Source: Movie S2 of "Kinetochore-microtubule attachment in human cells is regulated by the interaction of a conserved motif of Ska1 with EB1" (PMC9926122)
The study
The authors ask how Ska1, part of the Ska complex at the junction between kinetochores and microtubules, relates to the microtubule plus-end protein EB1, using human cells, binding assays, NMR and high-speed atomic force microscopy (HS-AFM). Ska1 has an N-terminal helical domain (residues 1-91), a disordered loop (92-132) and a globular C-terminal domain (133-255).

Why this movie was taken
It is one of three HS-AFM movies (EB1 alone, Ska1 alone, the two mixed). No cells are present: purified recombinant Ska1 (10 nM in the figure legend) lies on mica in buffer and is scanned in tapping mode. There is no fluorescence; brighter orange means greater height above the mica (figure colour scale 4.25 nm). Single panel, 0.15 s per frame, printed clock 0.00 to 12.45 s. The figure frames are 50 × 50 nm; the movie has no scale bar. Nothing in the frames labels the domains.

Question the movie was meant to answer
What shape does Ska1 alone take on the surface, and do its parts change shape or position relative to each other over time?

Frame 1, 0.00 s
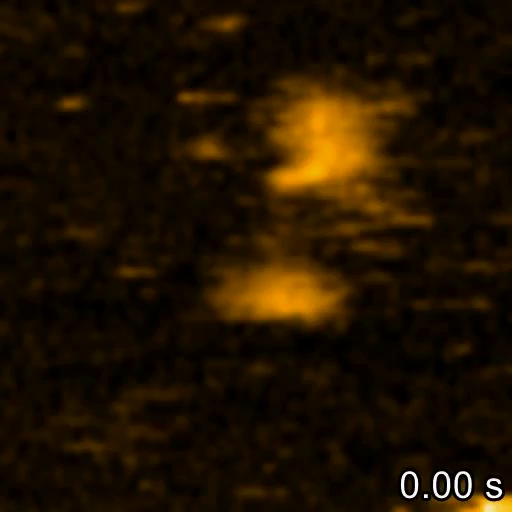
Ska1 helps keep kinetochores attached to microtubules that grow and shrink. In cells it works within the Ska complex, where its N-terminal helices pack with Ska2 and Ska3, and its globular C-terminal winged-helix domain binds microtubules [PMC3923297]. The disordered loop between them should act as a flexible tether, letting the microtubule-binding head swing and search relative to the rest of the complex. EB1 marks growing plus ends, so Ska1 alone is the baseline for asking what EB1 changes. Here Ska1 has no partners or microtubule, so any motion must come from thermal fluctuation, limited by adhesion to mica and perhaps nudged by the tip.

At the start, the protein appears as two raised bodies with a much lower gap between them, as expected for two folded domains joined by a thin, mobile loop. A faint, ragged column of low material crosses the gap, perhaps the disordered chain blurred because it moves faster than the tip scans. The upper body is slightly taller, with a sideways projection; the lower one has only about half its footprint. Neither can be assigned to a domain, and tip width enlarges both. Two neighbouring molecules, or a dimer, could also look like this, although purified Ska1 elsewhere ran mostly as a monomer [PMC4894954]; whether the bodies stay together over time will help distinguish a tethered pair.

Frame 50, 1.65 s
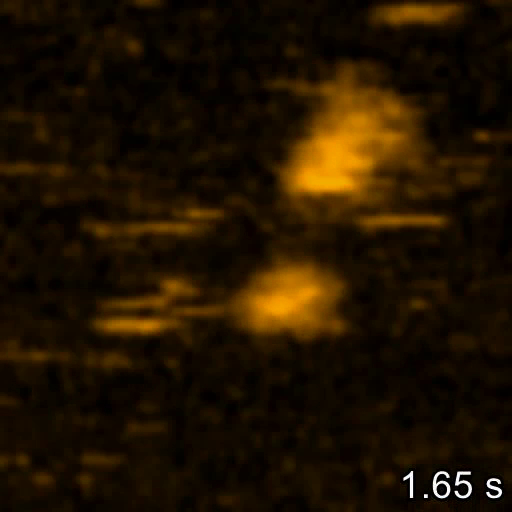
Ska1 behaves like two bodies held together by a flexible link: both persist as a pair for 1.65 s, never merging or drifting apart, as expected of tethered domains more than of two chance neighbours, though strong adhesion to mica could also hold neighbours in place. Their spacing already fluctuates: the gap narrows from about 6 to 2 nm at 0.15 and again at 0.45 s, then reopens (assuming a 50 nm field). A faint, thin bridge runs between them at 0.75 s and low material joins them again at 1.35 s, probably the disordered loop. Disordered chains of 41 residues are expected to span about 8 nm on mica on average [PMC9776203] and about 15 nm fully extended, so the gap is within reach.

The two bodies differ in mobility. The upper one changes outline repeatedly, from compact and slanted forms to a fan at 0.90 s, a hook at 1.35 s, a Y with its stem toward the partner at 1.50 s and a slant again, so its projection is not a fixed feature. The lower one throws out a low shoulder at 0.30 and 0.90 s, then becomes rounder and changes less. Perhaps the upper body is the helical region, loosely packed without Ska2 and Ska3, and the lower the winged-helix domain, but uneven adhesion or tip pushing could also explain the contrast.

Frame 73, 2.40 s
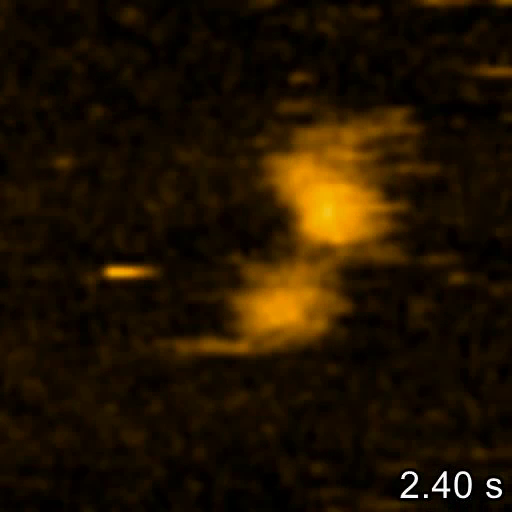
The two bodies draw closer again, as flexibly linked domains can. Their centres close from about 16 nm at 1.95 s to 12 nm at 2.10 s, move back to nearly 14 nm at 2.25 s and return to 12 nm at 2.40 s, again assuming a 50 nm field, so the gap almost closes, reopens to about 4 nm and almost closes again. This looks like back-and-forth thermal motion more than steady compaction. The upper body does most of the moving while the lower stays almost in place, which rules out simple image drift and weakens the idea that adhesion merely pins two neighbours.

Low, diffuse material lies between them at 1.80 and 1.95 s and fills much of the gap at 2.40 s. This is probably the disordered loop, slackening as the domains approach, though tip blur from such close bodies could contribute. The upper body also reverses its slant between 2.25 and 2.40 s, with streaked edges suggesting parts moving during the scan. It may be rotating on the surface or rearranging internally; tip pushing remains possible.

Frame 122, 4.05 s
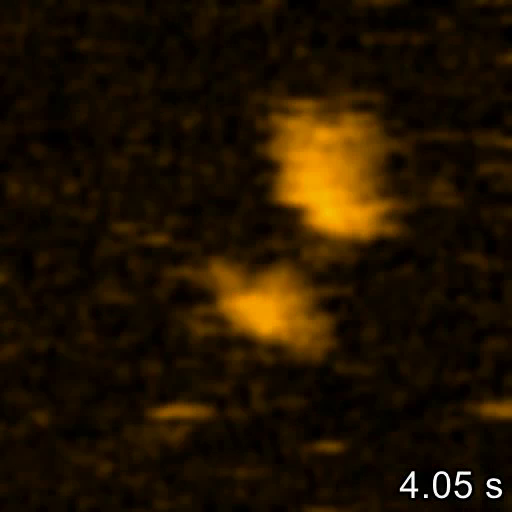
Ska1 stays a close pair for most of this interval. Low material fills the narrow gap in every scan from 2.55 to 3.90 s and thins out only at 4.05 s, when the gap reopens to about 4 nm (assuming a 50 nm field). This fits a slack disordered loop lying between the domains, although tip blur between close bodies could mimic it.

The upper body swings between two leans: it flips within 0.15 s after 2.40 s, holds that lean through 3.60 s, then is reversed from 3.75 to 4.05 s, spreading sideways on the way at 3.90 s. It may be rocking between favoured contacts with mica.

The lower body changes again, from rounded to forked at 4.05 s. That weakens my suggestion that its steadiness marks it as the winged-helix domain: a compact fold should not fork, so rotation, loop segments at its edge or motion during the scan are likelier. A patch beside it at 3.75 s has gone by 4.05 s, probably a passing molecule.

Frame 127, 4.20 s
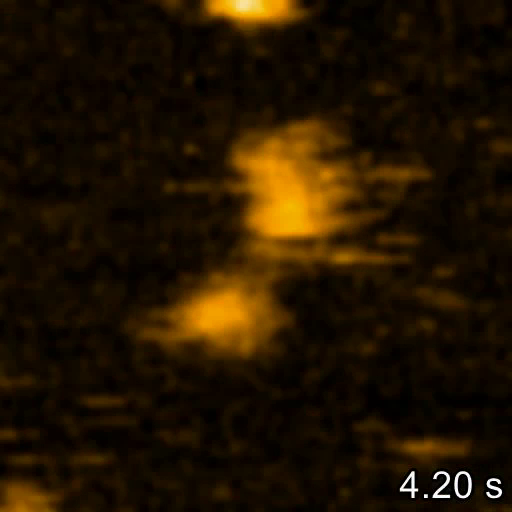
Ska1 now shifts as a unit. Both bodies move sideways together by about 4 nm (if the field is 50 nm wide) in one 0.15 s frame, and their spacing and direction from each other barely change. Tethered domains sliding over mica would do this, but so would a shift of the whole scan, and no fixed landmark separates the two. The shared step is therefore weaker evidence for a tether than it looks.

Internal motion continues. The lower body loses its fork and becomes a rounded mound with diffuse edges, which supports a transient state over a fixed two-pronged fold. The upper body frays into streaks along one side and ends abruptly below, probably because parts moved or were pushed between scan lines. Faint material again spans much of the gap, perhaps the loop.

A taller object at the upper edge and a lower one at a corner are newly in view, probably other molecules that arrived or entered as the field shifted.

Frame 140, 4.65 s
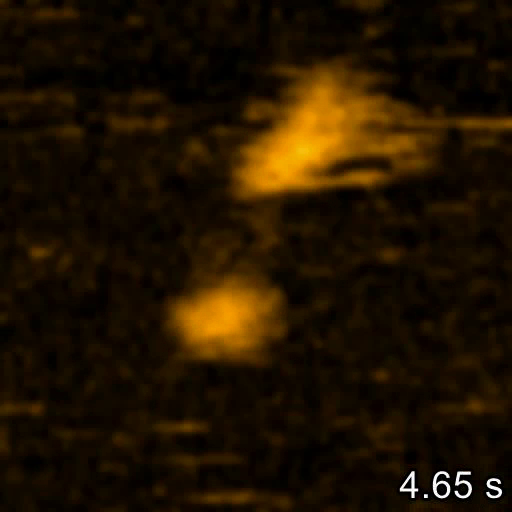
Ska1's upper body opens out and retreats while the lower body holds its place as a compact mound, so the two parts again move independently and a scan shift cannot explain it. Assuming a 50 nm field, the gap grows from about 4 nm at 4.35 s to 7 and then 8 nm, and the centres reach about 19 nm apart. Faint material crosses it at 4.35 s and thins to a weak strand at 4.65 s, as a disordered loop might when drawn out.

The upper body goes from compact at 4.35 s to a two-armed form at 4.50 s, then a broad triangle with a low slit at 4.65 s, nearly twice its former width but only about a third larger in footprint. It was as large in the fanned forms of 0.90 and 1.50 s, when nothing was seen to join, so added material is not needed. Helices splaying apart, or a part flicking between positions during the scan, could give the arms. A separate object beside it at 4.50 s is no longer distinct at 4.65 s, so a passing molecule may still have touched it.

Other neighbours come and go within a frame or two, so they are probably loosely adsorbed molecules.

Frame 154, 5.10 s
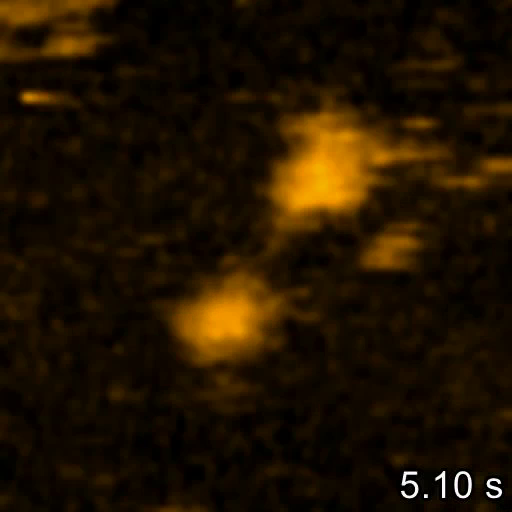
Ska1 now shows its tether most clearly. A thin strand spans the gap between the bodies, broken at 4.80 s, nearly continuous at 4.95 s and fainter at 5.10 s. Tip blur between close bodies would not draw a narrow thread across 6-7 nm (assuming a 50 nm field), so this strengthens the case for a linked pair. The length suits a disordered 41-residue chain, partly extended and held still long enough to scan. The strand repeatedly meets the same lower corner of the upper body, as a fixed attachment would, though it does not identify either domain.

The upper body's broad, slit form is gone within 0.15 s, leaving a slanted core and streaks alongside, then a rounder mass. Such quick loss favours a loosely held neighbour or smearing over stable splaying of helices. The patch beside it at 5.10 s could be a departing molecule, but cannot be traced. The upper body then settles closer, narrowing the gap to 5-6 nm, while the lower body stays put, so the stretch was reversible.

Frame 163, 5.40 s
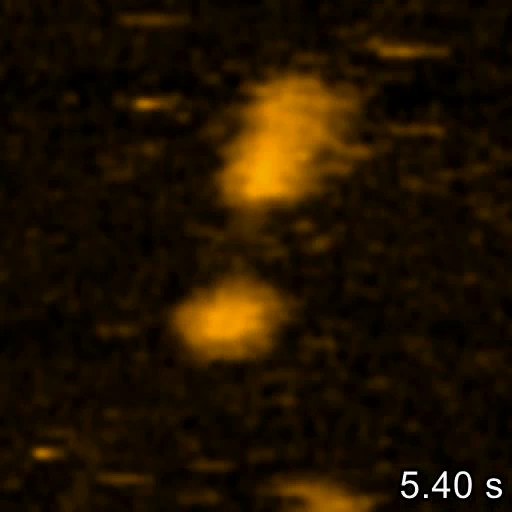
Ska1's upper body swings around the lower one, the kind of hinged motion a flexible link allows. The lower body stays nearly still while the upper shifts about 4 nm sideways (if the field is 50 nm wide), reducing the pair's tilt by roughly 15-20°. Their centres remain about 18 nm apart. A slack tether sets only a maximum distance, so surface contacts may also guide this arc.

The linker follows the swing. Its strand spans the gap at 5.25 s, more upright than before, and at 5.40 s faint stubs from both bodies point toward each other, with only diffuse material between. This realignment strengthens the case for a tether, probably the disordered loop, blurred at its middle by motion.

The upper body is jagged at 5.25 s, probably because it moved or was pushed during the scan, then becomes a smoother, elongated form. That quick recovery argues against lasting unfolding. The nearby patch has vanished, so it was probably a loosely adsorbed molecule.

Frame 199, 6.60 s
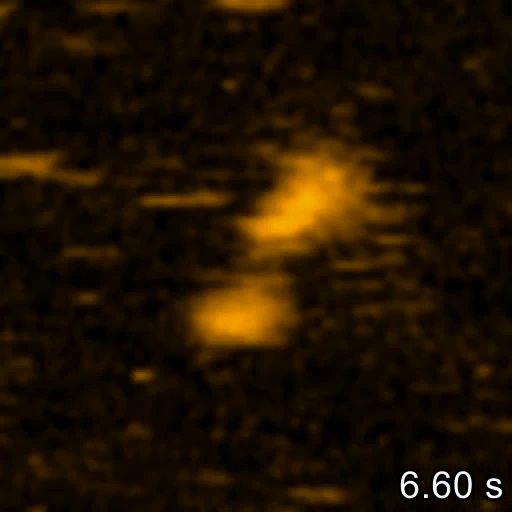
Ska1's upper body rocks through a full swing while its distance from the partner opens and closes. It leans further by 5.70 s, fans into an inverted triangle by 6.00 s, takes the opposite lean at 6.15 s, becomes compact at 6.30 s, and has its earlier lean back by 6.60 s. A faint strand meets its lower end at 5.70 s, the triangle's tip at 6.00 s and the near corner at 6.45 s, suggesting the body pivots near its tether attachment.

The two-armed form returns with no neighbour seen joining, which again argues that no added material is needed. One solid and one streaked arm could mean rapid flicking between leans during a scan, or loosely packed helices splaying; height alone cannot separate these.

The gap narrows from about 9 to 4 nm by 6.15 s, reopens to 8 nm at 6.45 s, then almost closes at 6.60 s as the upper body moves about 7 nm in one 0.15 s step (assuming a 50 nm field). The lower body barely moves, so the upper body itself approaches, probably as its slack tether allows.

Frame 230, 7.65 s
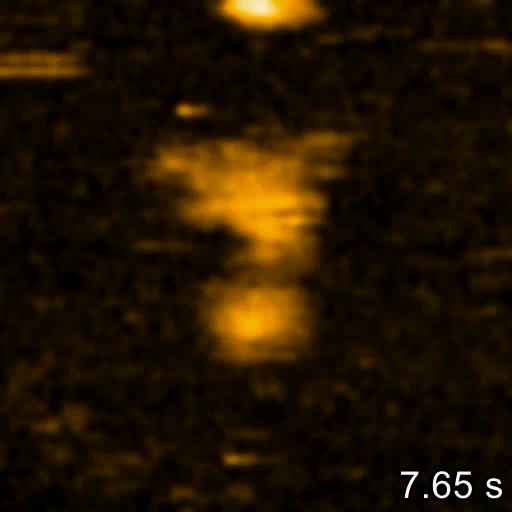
Ska1's two bodies touch, part and touch again while the lower one barely moves, as a slack tether would permit. At 6.90 s they lie about 5 nm apart (assuming a 50 nm field). A faint slanting strand, probably the disordered loop, joins them at 7.05 s, and at 7.20 s they meet, with the upper one in its opposite lean and the centres about 10 nm apart. They draw back to a low waist at 7.35 s, meet again at 7.50 s with the centres about 9 nm apart, and are separated by a lower neck at 7.65 s. Each meeting lasts a single scan, so these contacts give no sign of stable binding between the two domains, and tip blur could hide a narrow gap.

The upper body also becomes a wedge narrowing toward its partner at 7.35 s and, by 7.65 s, a broad two-armed triangle almost directly above it. This shape keeps recurring with its narrow end toward the tether, consistent with pivoting near the attachment or with loosely packed helices splaying. A streaky neighbour lay near one arm's later place at 7.35 s, but a similar patch is well away at 7.50 s, so added material has little support.

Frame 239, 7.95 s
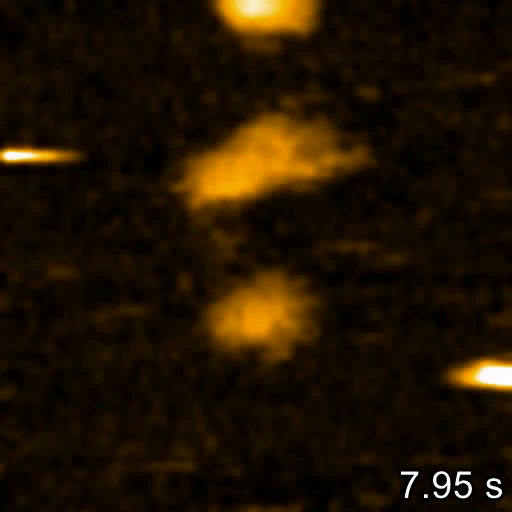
Ska1's upper body pulls back from its partner and rotates, so the close approach at 7.65 s was again brief. By 7.80 s the two-armed triangle has become a slanted, elongated mass, and the gap has reopened to about 7-8 nm (assuming a 50 nm field). By 7.95 s this mass lies flatter, with a tapering projection at its far end. The lower body and the neighbour at the upper edge barely move, so this is not a scan shift.

Faint material runs from the upper body's near end to the lower body at 7.80 s and more weakly at 7.95 s, on the opposite side from the narrow end at 7.65 s. It is probably the disordered loop following its attachment point as the body turns, though its path is blurred.

The triangle's rapid loss argues against stable helix splaying. Streaks beside the upper body at 7.80 s could be a departing neighbour or a part flicking during the scan; they are mostly gone by 7.95 s. The lower body stays compact.

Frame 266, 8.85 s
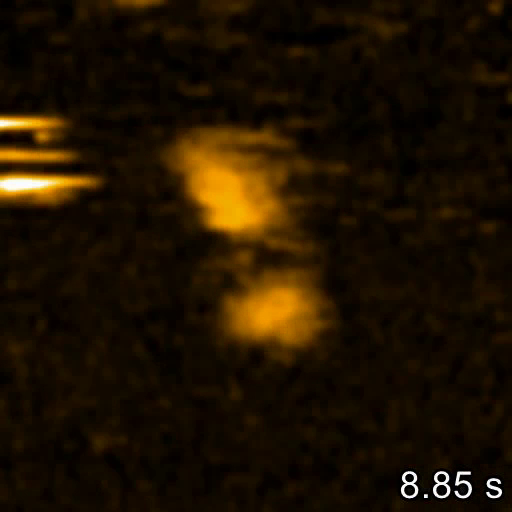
Ska1's upper body reverses its lean and settles toward the lower one, more gradually than in the earlier flips. It stays slanted at 8.25 s, spreads into a ragged fan at 8.40 s, lies nearly flat and compact at 8.55 s, fans again at 8.70 s, and by 8.85 s leans the opposite way. Meanwhile the gap narrows from about 7 to 4 nm (assuming a 50 nm field), while the lower body stays compact and shifts only 1-2 nm.

Low material beneath the upper body at 8.25 s becomes a faint column between the bodies at 8.55 s and shorter, broader links by 8.85 s, probably the loop slackening. The fan forms and collapses twice within 0.6 s without a distinct neighbour seen joining, favouring a part flicking between positions during the scan over added material; brief helix splaying remains possible.

The neighbour at the upper edge fades, returns, shifts sideways and nearly vanishes, so it is loosely held and a weaker landmark than I implied.

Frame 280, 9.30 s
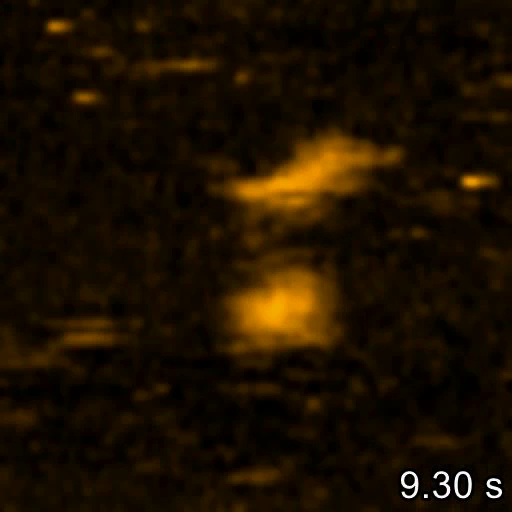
Ska1's upper body swings across the top of the lower one, again like a part on a flexible hinge. It stays put through 9.00 s, when only its outline becomes notched. It then moves about 7 nm sideways (assuming a 50 nm field) and passes from one side of its partner to the other by 9.30 s. The lower body shifts by only about 1 nm, so this is not a scan shift.

The upper body lengthens and flattens at 9.15 s, then reverses its lean within 0.15 s into a thin form about 15 nm long. Extended, loosely packed helices could probably look like this, but motion between scan lines could also thin or shear a compact body.

The gap widens from 3-4 to 5-6 nm in the final step. Faint material lies below whichever end is nearer the partner, first one end and then the other. This weakens my idea of a pivot at one fixed attachment: the body may have rolled over, or the loop is too blurred to locate its root.

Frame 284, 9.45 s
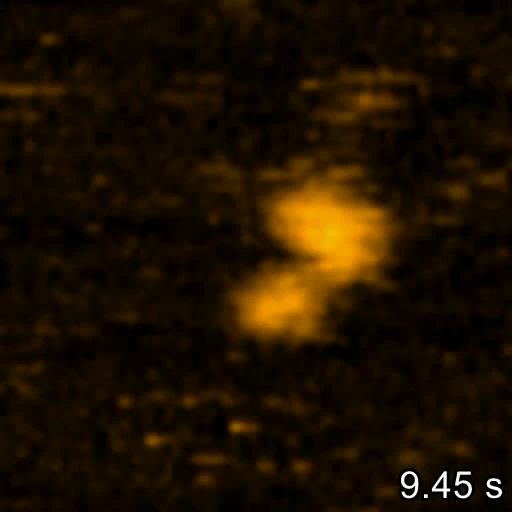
Ska1's two bodies come into apparent contact again, as at 7.20 and 7.50 s, when the upper one drops about 6 nm toward its partner in one 0.15 s step (assuming a 50 nm field). Their centres close from about 13 to 8-9 nm, the closest so far, while the lower body stays put, so the upper body itself moves, as a slack tether allows. Their facing corners now join through a slightly lower saddle, leaving a notch on one side. This could be domains touching, the loop bunched between them, or tip blur across a narrow gap; binding would require the contact to last.

The upper body also reverses its lean and goes from a thin, 15 nm form to a compact, taller mass about 12 nm across. That rapid recovery makes a lasting helix extension at 9.30 s unlikely and favours distortion by motion during the scan, though a brief opening remains possible. Low streaks above the body may be parts still moving or a loosely adsorbed neighbour.

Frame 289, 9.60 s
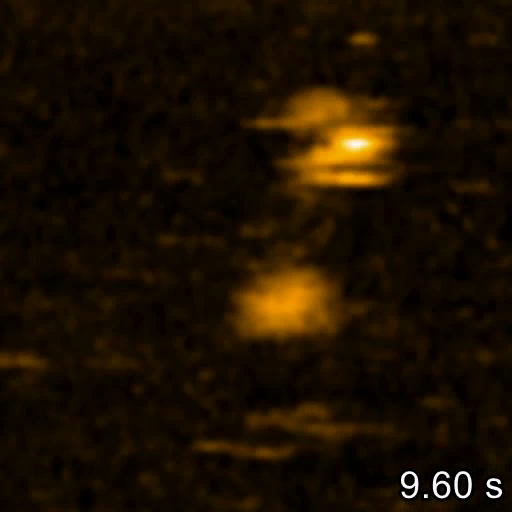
Ska1's two bodies separate within one frame, so the contact at 9.45 s was brief and gives no sign of stable binding between them. The upper body retreats about 8 nm and opens a gap of 7-8 nm (assuming a 50 nm field), while the lower body stays nearly in place and becomes rounder. Faint, broken patches lie across the gap, perhaps the disordered loop drawn out again but moving too fast to trace.

The upper body breaks into bands with a sharp lower edge, probably because it jumped or was pushed between scan lines, so these need not be separate pieces. One spot is now much taller than anything at 9.45 s. Part of the body may have tipped up off the mica or ridden over a neighbour, though a tip-tracking overshoot could also produce it. The lower, rounded cap beyond it lies near the streaks seen at 9.45 s, so a loosely held neighbour is plausible; a displaced part of Ska1 is the alternative.

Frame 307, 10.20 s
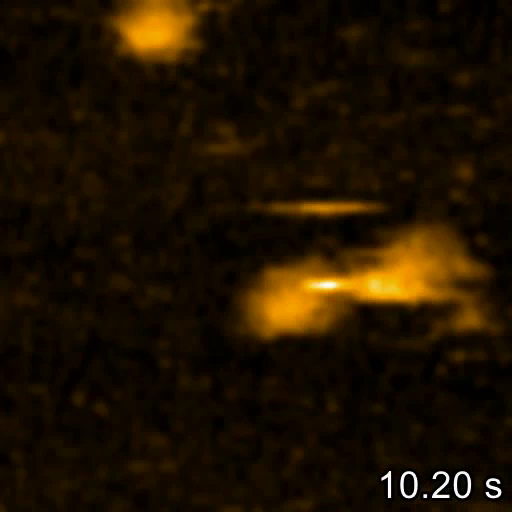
Ska1's upper body makes its largest swing yet, moving from above its partner to beside it between 10.05 and 10.20 s. It travels about 13 nm and turns roughly 60° around the lower body (assuming a 50 nm field), while their centres stay 12-13 nm apart. The lower body and a newly seen neighbour at the upper edge barely move, so this is a real swing, consistent with a flexible tether. A lone streak remains where the upper body had been, probably because it was caught there briefly during the scan.

Beforehand, it changes from a broad column to a thin V, then a ragged fan. The V's arms, about 17 and 10 nm, look too long together for one 91-residue helical domain, even fully helical, so motion during the scan or added material is likelier than simple helix splaying.

The bodies now join through a tall spot, perhaps overlapping parts or a tip-tracking overshoot. One frame cannot show binding.

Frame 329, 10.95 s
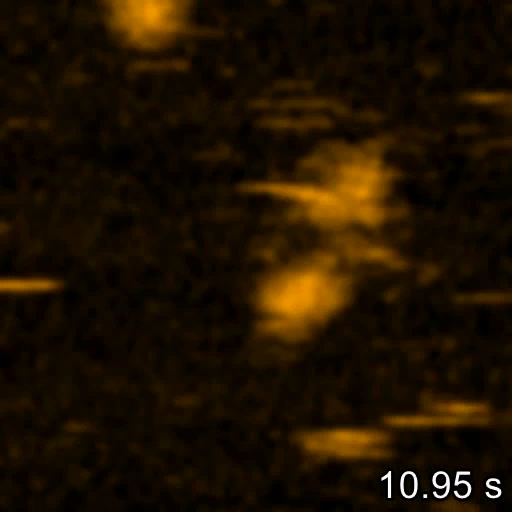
Ska1's mobile body, the one that began uppermost, stays beside its partner for about 0.6 s, then swings back above it. Between 10.80 and 10.95 s it travels at least 9 nm and turns by about 50° (assuming a 50 nm field, whose edge clips the body at 10.80 s), nearly undoing the last swing, while the partner hardly moves. Returning instead of wandering off strengthens the case for a tethered pair.

Side by side, the bodies stay in apparent contact longer than before. The tall junction is gone at 10.35 s, so it was momentary overlap or a tip overshoot, but a shallow saddle still joins them there and at 10.50 and 10.65 s; they part at 10.80 s. With 10.20 s, that is four scans in a row, where the earlier contacts lasted one. A weak, readily broken attraction could do this, but so could chance surface contacts, and tip blur may hide a narrow gap.

The mobile body also becomes lower and more spread from 10.65 s, while its partner keeps its height. It may be flattening or loosening on mica, but rapid motion would also blur it, and the many new streaks, probably molecules skimming past or dragged by the tip, make outlines less reliable. Faint oblique material between the bodies at 10.95 s may be the loop.

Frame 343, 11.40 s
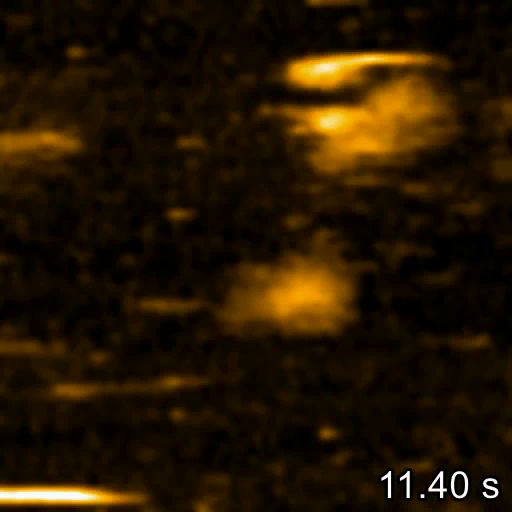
Ska1's mobile body draws in over its partner, then springs away, again within a slack tether's reach. It shears into slanted bands at 11.10 s, probably by moving between scan lines. By 11.25 s it is a compact, taller column above its partner, with low material filling the gap, perhaps the bunched loop or tip blur. That recovered height argues against the lasting flattening I suggested at 10.95 s.

By 11.40 s it has retreated about 9 nm diagonally, opening an 8 nm gap (assuming a 50 nm field), while the partner's core stays put. Only scattered patches and a faint plume from the partner mark a possible drawn-out loop. The partner gains a low shoulder, which could be loop, motion or adsorbed material.

A tall band and spot now flank the mobile body. The upper-edge neighbour turned streaky and shifted toward the pair at 11.25 s and is now gone, so it may have joined, though it cannot be traced; a jump of the body itself or tip overshoot could also explain them.

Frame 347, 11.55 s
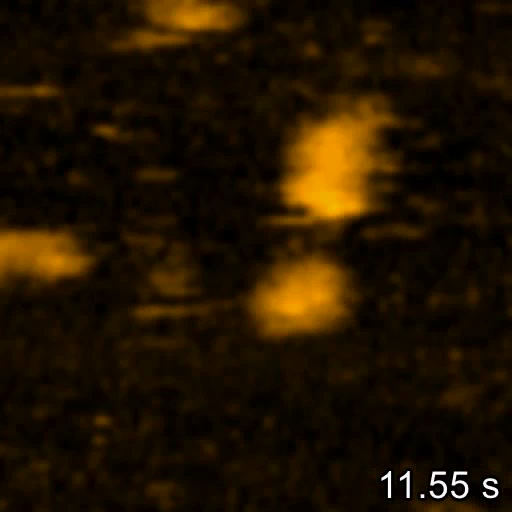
Ska1's mobile body springs back toward its partner, so the stretch at 11.40 s was as reversible as the earlier ones. It moves about 5-6 nm diagonally in one 0.15 s step, and the gap closes from about 8 to 3-4 nm (assuming a 50 nm field). The partner's core barely moves, so this is not a scan shift. Faint material lies between their facing ends, perhaps the slackened loop, though no strand can be traced.

The mobile body is again a compact column, and its tall band and spot are gone. Stable added material therefore looks unlikely; a brief collision, a jump during the scan or tip overshoot fits better. An object is back at the upper edge, which further weakens my suggestion that the neighbour there had joined, though its identity cannot be confirmed.

The partner loses its low shoulder and rounds up, so that shoulder was transient too. Another object appears well to one side, probably a loosely adsorbed molecule.

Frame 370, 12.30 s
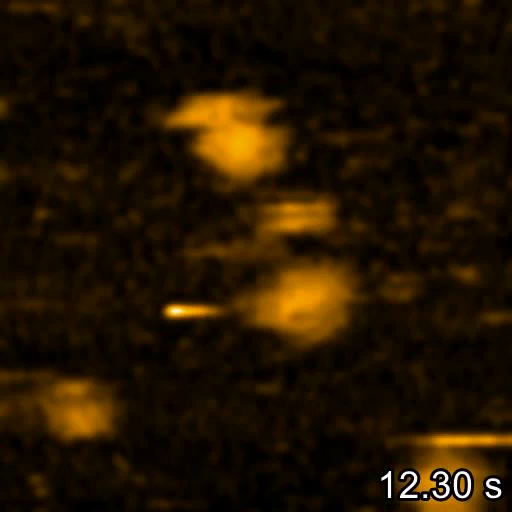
Ska1's mobile body rocks close to its partner, then swings outward in a single step. From 11.70 to 12.00 s it leans over the partner across a gap of about 3-5 nm (assuming a 50 nm field). It is retreating by 12.15 s, and by 12.30 s it has moved about 9 nm sideways, while the partner's core barely shifts. The centres are now about 18 nm apart, a separation seen before, so this is still within the tether's reach.

A banded patch now lies in the gap. It looks too broad for a single extended chain, so it may be bunched loop, part of the mobile body caught mid-jump, or a passing molecule. The body's fork, sideways V and offset blocks change every frame, favouring motion during the scan over stable helix splaying.

The partner carries a low side lobe at 12.00 and 12.15 s, perhaps loop or adsorbed material, that is mostly gone by 12.30 s. Very tall streaks appear away from the mobile body, which supports passing molecules or tip overshoot as the source of its earlier tall spots.

